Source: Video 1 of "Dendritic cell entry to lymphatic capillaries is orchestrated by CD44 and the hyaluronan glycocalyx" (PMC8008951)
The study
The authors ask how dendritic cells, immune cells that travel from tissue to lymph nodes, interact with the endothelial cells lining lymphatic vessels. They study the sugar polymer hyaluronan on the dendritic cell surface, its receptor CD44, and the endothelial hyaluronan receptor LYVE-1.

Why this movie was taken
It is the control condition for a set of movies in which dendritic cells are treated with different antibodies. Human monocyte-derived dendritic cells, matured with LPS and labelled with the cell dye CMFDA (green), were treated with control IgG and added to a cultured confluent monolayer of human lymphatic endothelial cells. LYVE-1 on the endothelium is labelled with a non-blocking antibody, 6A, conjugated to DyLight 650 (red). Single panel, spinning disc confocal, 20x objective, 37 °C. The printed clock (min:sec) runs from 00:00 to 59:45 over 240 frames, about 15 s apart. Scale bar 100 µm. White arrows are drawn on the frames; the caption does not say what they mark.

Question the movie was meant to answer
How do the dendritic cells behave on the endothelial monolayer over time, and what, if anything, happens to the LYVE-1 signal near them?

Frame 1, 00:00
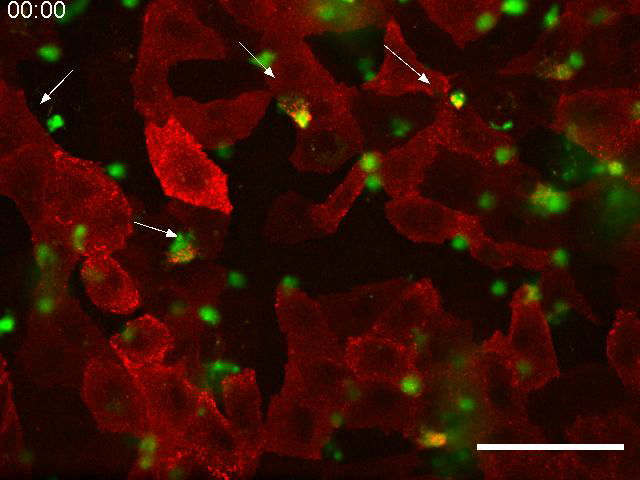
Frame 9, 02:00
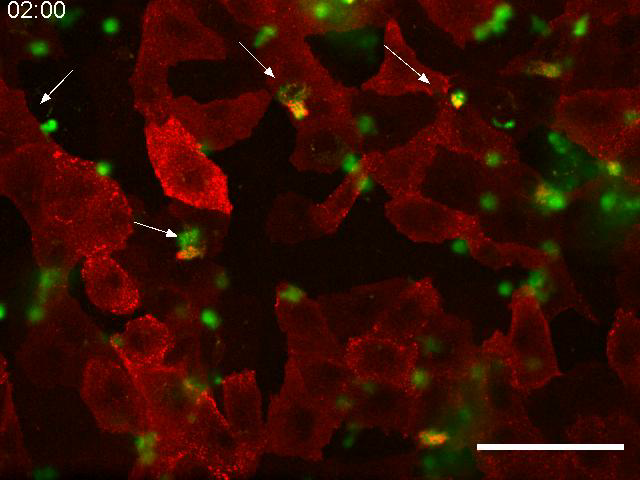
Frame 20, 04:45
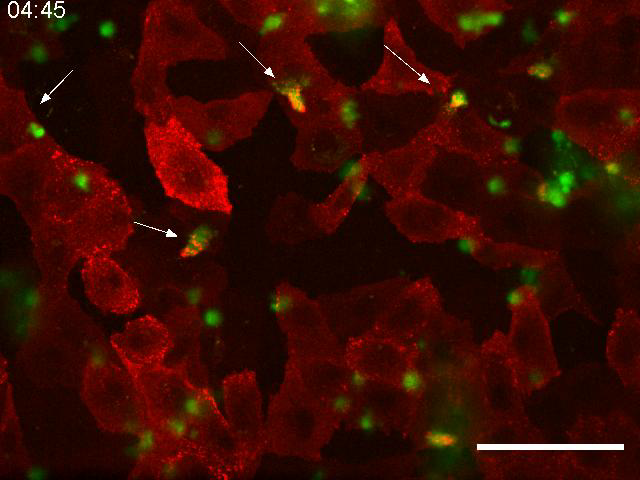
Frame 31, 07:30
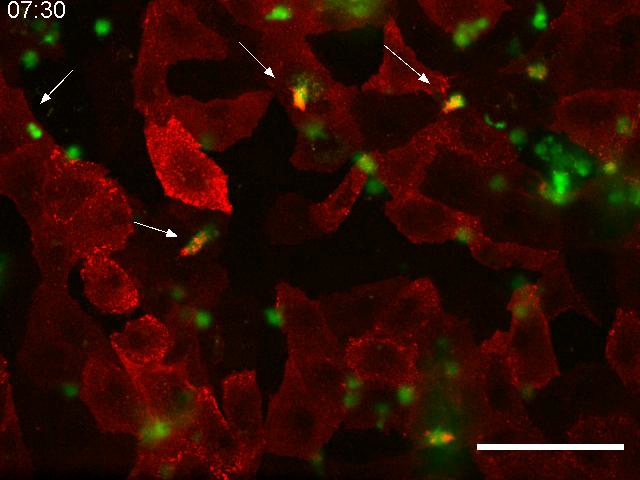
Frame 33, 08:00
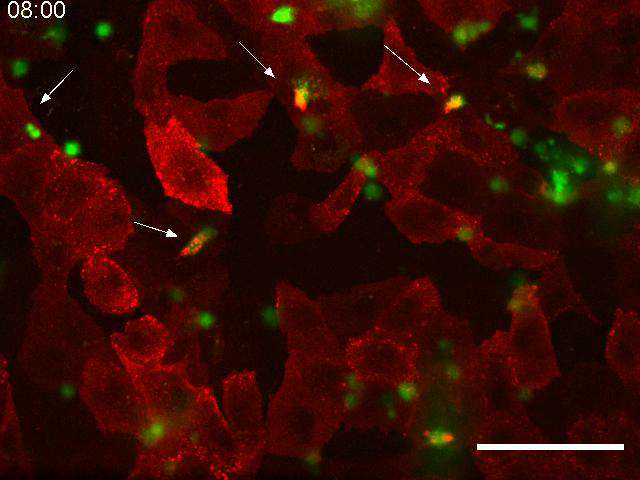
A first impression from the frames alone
Dense LYVE-1 patches sit on endothelium that offers little receptor. The ragged cell's patch rivals the most LYVE-1-rich endothelial cell in brightness, yet it sits over a dim cell, and no obvious depleted halo surrounds it. Unlabelled dendritic cells cross LYVE-1-rich cells without gathering any. Lateral recruitment from the cell beneath may therefore not explain the early patches. They may have been collected elsewhere before the movie, drawn over a large area, or carried by the dendritic cell. Fc-mediated uptake of labelled 6A is also possible.

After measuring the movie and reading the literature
Bright LYVE-1 patches probably gathered from wider endothelium
A bright patch of a lymphatic receptor under one immune cell holds a large share of what the dim vessel cells beneath display; another cell more than trebles such a patch on camera, so gathering from a wide area is the likeliest source, but the movie cannot show where the earliest patches came from.

The first reader saw two dendritic cells on very bright LYVE-1 patches over dim endothelium and doubted that the receptor was gathered locally. The tests that would settle this (LYVE-1-deficient endothelium, Fab label, imaging from addition) cannot be run on these files.

The patches are real in both cells. Under the ragged cell the brightest pixels average 197, above the median (158) of the richest endothelial cell but below its brightest parts (240). Its patch equals 35-70% of the label visible in the dim territory around it. The second cell is no puzzle: its patch is about 14% of its endothelial cell's signal. The mismatch therefore rests on one cell.

Gathering on camera is best seen at the left arrowed cell, 1 of 4. Its red excess rises from under 1k at frame 159 to 20k at 173 and 63k at 229. Focus changes during landing, so the start is uncertain, but the later threefold rise is in focus. The right patch grows 2.5-fold by frame 49. Video 2, a zoom of the upper cell, shows puncta consolidating into one mass and later left on the endothelium. Whether that patch also grows is unclear: Video 2 says 1.7-fold, the main movie says flat. An unarrowed bottom patch only declines.

No halo is visible by eye. Against each pixel's own dendritic-cell-free value, there is a clear shallow dip in 2 of 3 measurable arrowed cells: 0.80-0.88 around the ragged cell, returning to 1.05-1.15 after dispersal, and 0.82 rising to 1.01 around the upper cell. The right cell gives only 0.90-0.99. Patch-free green cells give 1.00-1.02, but they are not matched for focus and cannot exclude codec ringing beside bright red. Several fixed boxes do not follow depletion and return.

Published LYVE-1 diffusion would make any loss broad and shallow; that is inference. The ragged loss covers only a quarter to a half of its patch, and 80% of the peak existed before recording. Earlier gathering and cup folding could fill the gap; import from a neighbour or antibody taken up by the dendritic cell remain possible. Endothelium was labelled and washed before dendritic cells were added. The CD44-antibody movies have too few cells to decide (8 of 43 against 2 of 16).

The paper already reports attachment to LYVE-1 clusters and induced clustering, and a review describes redistribution into cups. The supply estimate and the dip were not found in what I read, and they mostly support that account. I put wide-area gathering at about 70%.

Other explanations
(a) Patch collected on a richer endothelial cell before the movie and carried over, about 10% for the ragged cell. For: 80% of its peak is present at frame 1; the rich cell is about 25 µm away. Against: no carriage seen; untested. 
(b) Labelled 6A on or in the dendritic cell (Fc binding or membrane nibbling), about 8%. For: a mouse antibody, no Fc block mentioned in the passages read, red overlaps green. Against: endothelium was labelled and washed before dendritic cells were added; in 1 cell puncta stay on the endothelium while the dendritic cell stays green. The CD44-antibody counts are too few to help. 
(c) Mainly optical: cup membrane stacked in one plane, or focus change, about 12%. It fits the budget gap and the left cell's first minutes; less well its later threefold rise in focus. 
(d) Green bleed as source of the patches: rejected, since bright green cells without red exist. Codec ringing as source of the dip: not excluded; the equally bright right patch gives a much smaller dip, which argues against ringing alone but also against a general halo.

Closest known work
Nearest: PMC8008951 (source, opened): same patches, described as LYVE-1 clustering at contact. PMC8393520 (review, opened): LYVE-1 redistributes from a punctate pattern into receptor-dense cups at the leukocyte interface. Left as new: only the supply estimate for one cell and the shallow relative dip in 2 of 3 cells, both supporting the known account. PMC7152780 (opened): actin-restricted LYVE-1 diffusion; no dendritic cell movie in passages read. PMC4825007 and PMC4701507 (abstracts only): clustering-dependent binding; ICAM-1 docking structures in blood endothelium.

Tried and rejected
Fixed-box time courses: ragged right falls from 17.8 to 10.4 and recovers to 17.2, but references vary by about 10% and other boxes disagree, so not decisive. First codec control had a masking error and returned no values; corrected in a check, but unmatched for focus and for red ringing. Left-cell fixed box (0.80 to about 0.5 of reference) not relied on: later contaminated by the patch and by missing values. Radial profiles of a check mix neighbouring endothelial cells. Video 2 dimming maps are uncorrected for global intensity; recovery is partial and one region ('below') rises throughout most of the movie. IM7 detections over bright endothelium are not evidence of recruitment.

